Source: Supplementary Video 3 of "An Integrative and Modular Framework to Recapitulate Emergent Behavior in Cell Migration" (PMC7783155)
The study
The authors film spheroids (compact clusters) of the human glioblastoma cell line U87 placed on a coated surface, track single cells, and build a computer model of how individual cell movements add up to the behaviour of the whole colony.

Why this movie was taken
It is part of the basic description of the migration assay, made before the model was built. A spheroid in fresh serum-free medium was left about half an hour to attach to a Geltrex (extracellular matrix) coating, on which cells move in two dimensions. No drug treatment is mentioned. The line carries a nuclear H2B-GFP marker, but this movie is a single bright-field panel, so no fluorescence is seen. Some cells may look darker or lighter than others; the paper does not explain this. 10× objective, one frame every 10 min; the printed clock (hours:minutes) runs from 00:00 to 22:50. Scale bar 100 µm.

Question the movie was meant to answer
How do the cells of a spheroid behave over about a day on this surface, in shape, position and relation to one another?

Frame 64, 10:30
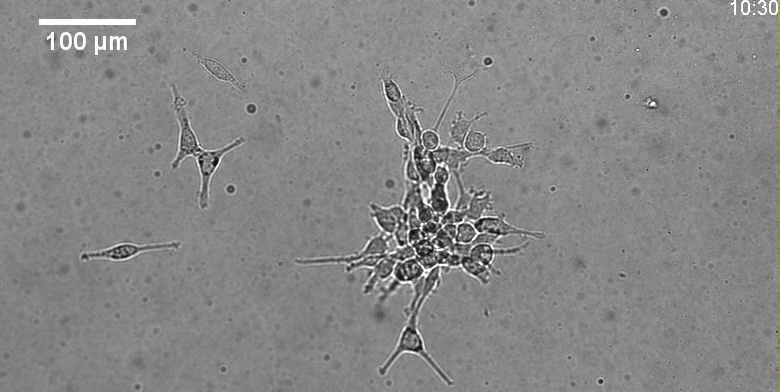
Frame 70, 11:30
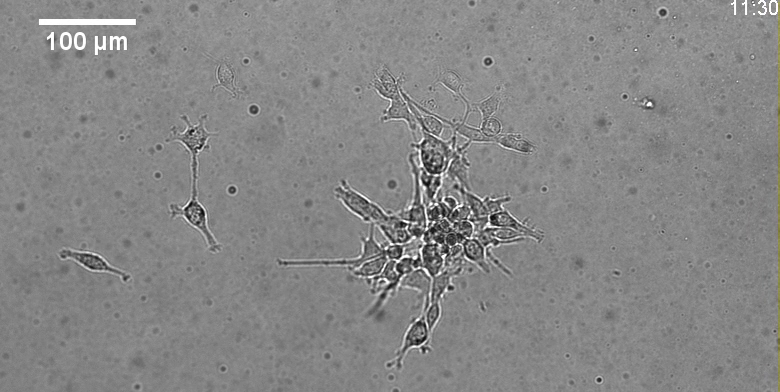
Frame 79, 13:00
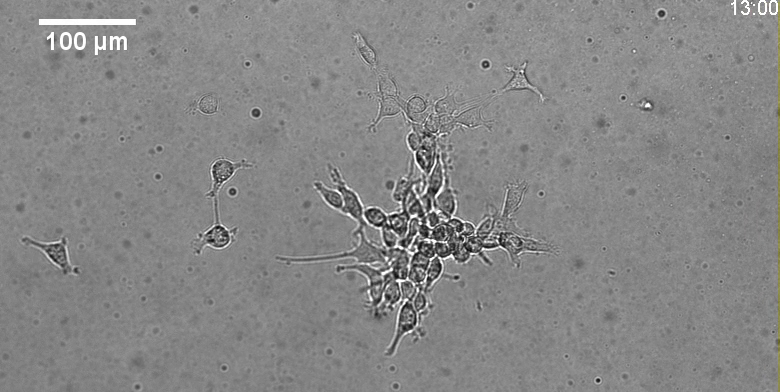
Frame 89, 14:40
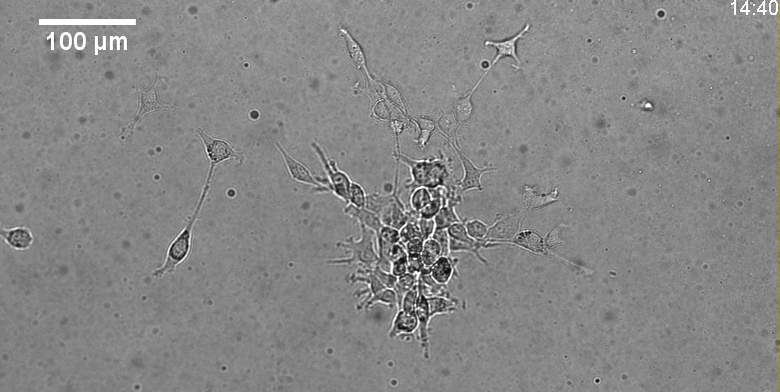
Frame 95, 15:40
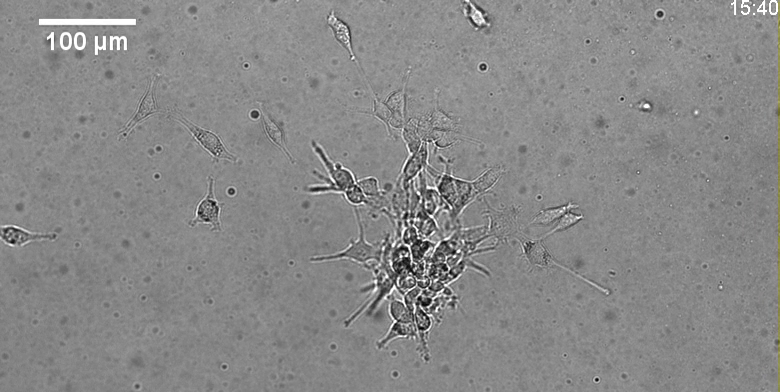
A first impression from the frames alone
Cells occupy different heights, so the '2D' colony may be partly three-dimensional. Seen: early cells share similar dark, sharp contrast. From about 10 h, upper-arm cells turn pale and nearly transparent, and the outermost first-group escapee is almost invisible at 14:40. By 17:10 distant upper and flank cells have bright refractile rims, while two bodies on the lower core flank stay very dark and blurred to the end. Established: bright-field contrast reverses across the focal plane. Inference: focus drift could shift the whole field, but dark, pale and bright cells in the same frame mean different heights or thicknesses. The coating may be domed, dimpled or tilted by the pull, or some cells may be sinking into it or riding over neighbours. This could explain the light and dark cells the background leaves open, and it would affect a two-dimensional migration model.

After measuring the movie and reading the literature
Tumour cell colony drags in its soft gel
Most of the dark, pale and bright look of these cells fits focus drift and a tilted field, but one pair of cells here sits at a clearly different depth from its neighbours, and specks in the supposedly fixed coating move toward the colony by tens of micrometres over the day.

Two tests that would settle this cannot be run here: there is no z-stack to measure height, and no cell-free or contractility-blocked movie to show what moves the gel.

The first reader saw cells of one contrast become a mixture of dark, pale and bright, and proposed different heights. The mixture is real. Of 20 cells placed by hand in the last frame, 11 are bright, 7 pale or mildly dark and 2 very dark.

Most of it looks like focus on a tilted field. In 18 cells, leaving out the dark pair, position across the image explains 67% of the contrast, and distance from the colony only 2%; in 24 cells of Video 1 the figures are 33% and 9%. Some specks in the coating, which are not cells, also change sign: 25 of 139 from dark to bright, 5 the reverse. So the pale escapee and the bright outer cells need no special biology, and there is no sign in these cells of a dome centred on the colony. My earlier automatic version of this test was contaminated by specks and is withdrawn.

The dark pair is different. It is blurred and dark one cell width from a sharp, nearly transparent cell, and lies 48-60 grey levels below the tilt plane, where the others scatter by 17; one other cell reaches 45. A similar group occurs in Video 2, so 2 of 4 movies. A smooth tilt does not give that. That these cells are lower, inside the coating, is inferred from standard optics and untested.

Asking whether the floor itself is still gave the strongest result. It is not. After removing the median drift, 139 of 139 specks in this movie move toward the core, and 126 of 138, 36 of 39 and 71 of 73 in Videos 1, 2 and 4; left and right sides close by 12 to 55 px. Near the colony in this movie the median is 43 px, about 44 um. The movement is seen; pulling by the cells is the likely but untested cause. Video 1 is the weakest case.

The paper draws cells on a rigid flat line and calls their paths two-dimensional. None of its five figures or its supplement shows gel movement or cell height, and a text search found no mention. U87 spheroids are already known to pull 3D collagen inward (PMC7192581), so only the surface setting is new. The practical point is modest: radial tracks here include some movement of the floor, though for the one returning cell checked in Video 4 it was a minor part.

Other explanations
Pure, even focus drift: explains part of the speck change; cannot give dark, pale and bright cells in one frame. About 5% as the whole story.
Tilt plus drift with no real height difference: explains most cells; does not give a blurred body one cell width from a sharp one. About 15%.
Doming or dimpling: predicts dependence on radius. Against: hand-placed cells R2 0.02 in main, 0.09 in Video 1. For: in Video 4 specks nearer the colony brightened more (rho -0.46), although its cell regression is unreliable. About 20% as a contributor.
Cell thickness or rounding: the dark bodies also look thick, and one other cell has a similar residual (-45); but thickness does not readily blur long thin processes. About 15%.
Stage drift or tracking errors for the speck movement: opposite sides close on each other without any model, and shuffled vectors do not converge. About 2%. A few specks are mistracked (17 of 389 outward).
Gel shrinkage or settling unrelated to cells: would need to centre on each colony; about 10%, since there is no cell-free control.

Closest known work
PMC7192581 (opened at keyword passages) is the nearest: U87 and A172 glioblastoma spheroids pull marker beads inward in 3D collagen, roughly radially and increasing over time, seen by bright-field time-lapse. Same: cell line, direction and kind of field. Different: embedded in collagen. What is left as new is only the setting: spheroids lying on a Geltrex surface, in an assay modelled as flat and fixed. PMC11069407 (opened at passages): GL261 glioblastoma spheroids in collagen contract the far matrix before migrating. Abstracts or openings only, not opened: PMC4896628, PMC7892880, PMC9189428 (monocytes indenting a substrate), PMC12914736 (review of 3D traction force microscopy). The search was limited to seven full queries plus one more on vertical invasion, so a surface example may exist.

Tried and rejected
Automatic cell-contrast regressions are withdrawn as evidence: many segmented objects were specks or noise and the bright right-hand cells were mostly missed. For the record they gave, in main, R2 0.08 for x,y in the first index and 0.36 and 0.24 in the second, with no clear time trend in one of them; Video 2 weak, Video 4 opposite in sign along x. They were replaced by hand-placed cells, whose positions I chose by eye in one late frame.
Shear with depth (specks that turned bright moving more): not significant in main (rho 0.12, p 0.21) or Video 4 (p 0.39), positive in Video 1 (0.38, p 0.0001) and marginal in Video 2 (0.37, p 0.04); not claimed.
Patch correlation for stage drift gave incompatible left and right drifts, which led to speck tracking. First tracking job gave no output.
Corrected from my first report: the statement that nothing elsewhere is darker than -24 was wrong; late frames reach -34, and -47 in frame 97.
Video 1 is the weakest case for the moving floor (R2 0.56; 12 of 138 specks outward, 27 without drift correction).

